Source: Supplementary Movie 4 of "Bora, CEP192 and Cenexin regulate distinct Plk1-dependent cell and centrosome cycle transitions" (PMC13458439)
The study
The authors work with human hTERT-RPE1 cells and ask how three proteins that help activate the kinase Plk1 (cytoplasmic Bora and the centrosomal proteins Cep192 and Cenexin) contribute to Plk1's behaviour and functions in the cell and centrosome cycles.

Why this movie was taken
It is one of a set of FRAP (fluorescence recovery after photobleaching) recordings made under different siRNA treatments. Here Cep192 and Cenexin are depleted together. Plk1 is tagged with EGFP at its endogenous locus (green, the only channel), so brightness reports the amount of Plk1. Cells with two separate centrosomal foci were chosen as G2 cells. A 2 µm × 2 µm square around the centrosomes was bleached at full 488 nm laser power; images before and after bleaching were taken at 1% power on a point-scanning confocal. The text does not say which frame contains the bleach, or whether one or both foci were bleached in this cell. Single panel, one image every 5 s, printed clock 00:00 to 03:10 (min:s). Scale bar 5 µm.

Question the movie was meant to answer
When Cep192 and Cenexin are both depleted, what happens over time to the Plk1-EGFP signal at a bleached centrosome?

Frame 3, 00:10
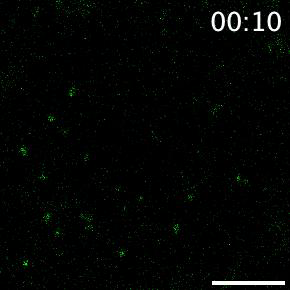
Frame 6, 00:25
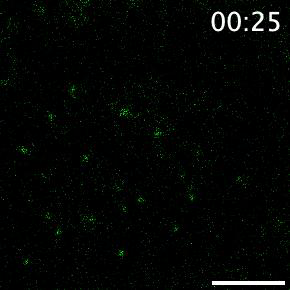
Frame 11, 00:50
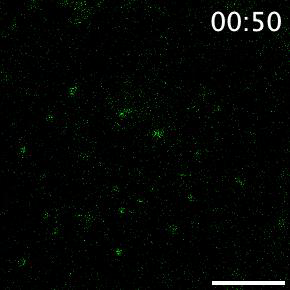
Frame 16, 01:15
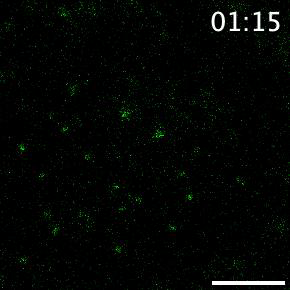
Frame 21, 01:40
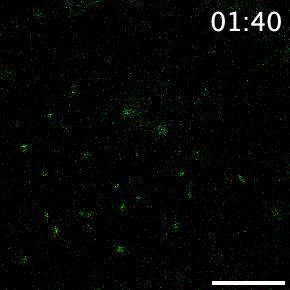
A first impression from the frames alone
The double-targeted cell shows a fast but small Plk1 recovery, with a deficit larger than the single treatments would suggest. Frames: both Plk1-EGFP foci vanish by 00:10, are compact again by 00:15, and level off near 40-45% of their starting signal for over two minutes. The earlier notes put the companion cells at about 80% (control) and 70-75% (single siRNA), with similar fast half-times. Inference: if this holds, losing both partners costs more than the two single losses added together. It would lower the exchanging fraction without slowing the fast phase. Cep192 and Cenexin might then act redundantly to keep Plk1 in a releasable state, for example through Aurora A activation or by providing low-affinity docking sites. The Plk1 left behind would sit on tighter sites. Removing scaffolds might naively be expected to loosen Plk1, so a larger apparently immobile fraction is the unexpected direction. Loss of bright kinase, detector saturation and cell-to-cell variation remain open.

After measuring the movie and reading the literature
Weak Plk1 recovery in one double-knockdown cell
In this one cell depleted of both Cep192 and Cenexin, the two bleached centrosomes regained only about 42% of their Plk1 glow, but the paper's 45 such cells regained about 90% on average, so the movie shows an unrepresentative recording and not an effect of the double knockdown.

Plk1 sits at centrosomes partly by exchanging within seconds with its surroundings. The reader saw that, in a cell depleted of Cep192 and Cenexin, bleached centrosomes recover fast but only to 40-45%, and proposed that losing both partners enlarges the stuck fraction.

First, what speaks against it. The paper measured 45 doubly depleted cells: mean recovery is about 0.9, mobile fraction is higher than in control, and the authors conclude that the immobile fraction disappears. The deciding test, raw curves from many cells, cannot be run here. The claimed more-than-additive loss is not established: the difference from additivity is -0.09 with a frame-noise interval of -0.22 to 0.03, one cell per condition.

The pixel observation itself is correct, in 2 of 2 centrosomes of 1 cell. Both are erased at frame 3, recover with a half-time near 5.5 s and stay flat at 0.42 ± 0.05. The same code gives 0.94 for control, 0.72 for each single siRNA and 0.92 for DMSO; 0 of 5 other FRAP movies shows such a low fast plateau. Spot width is unchanged, ten unbleached nuclear foci keep a median 0.77, and simulated clipping changes the ratio by at most 0.03. Pool loss contributes but does not suffice. Why this recording is low remains untested; a small focus shift or a net loss of Plk1 is possible.

With the paper's formula a 2 µm box gives 0.52-0.61, below the lowest plotted dot of about 0.66; a 4.5 µm box gives 0.57-0.72. The recording is at or below the edge of the reported distribution.

Two practical notes for reuse. Supplementary Movie 4 does not illustrate the claim it is cited for. Fig. 2H shows the same cell looking almost recovered at 02:55, but there the nuclear foci and clock also look brighter, unlike in the other three rows. In the movie the centrosomes are then at 0.48 and the nuclear foci at 0.83 of frame 1, and doubling the gain resembles the panel. A different display gain is my inference by eye. Second, in all 6 recordings diffuse signal is dimmed several micrometres from the target and no pool correction is described. Omitting such corrections can lower mobile fractions (PMC4446327), so part of the control's immobile third might be pool loss; I did not test that.

'Artefact' refers to the claimed treatment effect, drawn from one unrepresentative recording, not to the pixels. A hidden retained fraction in a subset of cells keeps about 5%.

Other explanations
A. Treatment claims. Double loss truly enlarges the immobile pool in general (the reader's reading): about 3%. For: fast half-time, flat plateau, both foci agree. Against: 1 cell versus 45 with the opposite result; excess over additivity includes zero. A retained fraction in a subset of such cells: about 5% (see novel case).
B. Reasons why this recording is low (within the best explanation; I do not rank them firmly).
Pool depletion: contributes but is not sufficient. Diffuse signal 4-6 µm away falls to 0.43-0.71 at frame 3 in all 6 recordings, but in this cell returns to 0.9-1.0 within 6 µm.
Small z shift: not excluded; unchanged spot width and rigid drift argue against a gross one.
Net loss of centrosomal Plk1 after the bleach: not excluded; FRAP cannot separate a lower steady state from unexchanged bleached molecules.
Display clipping or saturation: rejected for the centrosome ratio.

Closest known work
Nearest: PMC13458439 (source, opened): same cell, same treatment; its 45-cell average is the opposite. What is left as new is only that the supplied example movie disagrees with the plotted result; no new biology. PMC9156973 (opened, FRAP passages): fly Polo turns over at centrosomes with t1/2 about 10 s, faster than Spd-2 and Cnn; same fast exchange, different organism, and no co-depletion FRAP in the passages read. PMC4446327 (opened, passages): omitting photofading correction lowers the apparent mobile fraction, with errors up to 20%; method only. PMC8325959 (abstract only, not opened): several Polo docking proteins at fly centrioles. The human Plk1 centrosome FRAP papers the source cites (refs 38, 39, 67) were not found by the search and not read.

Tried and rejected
First tracker lost one siCep192 centrosome late (plateau 0.02); replaced by frame-to-frame linking. The box values in a check used that first tracker, so the a check box values are the ones reported. In a check two siCep192 reference foci merged; control and DMSO references are few and fall strongly, so pool-normalised values give rank order only. Some boxes around close pairs include neighbouring foci and exceed 1. The exponential fit to BI2536 failed. Clipping and saturation were tested and rejected. More-than-additive loss was tested and not established.

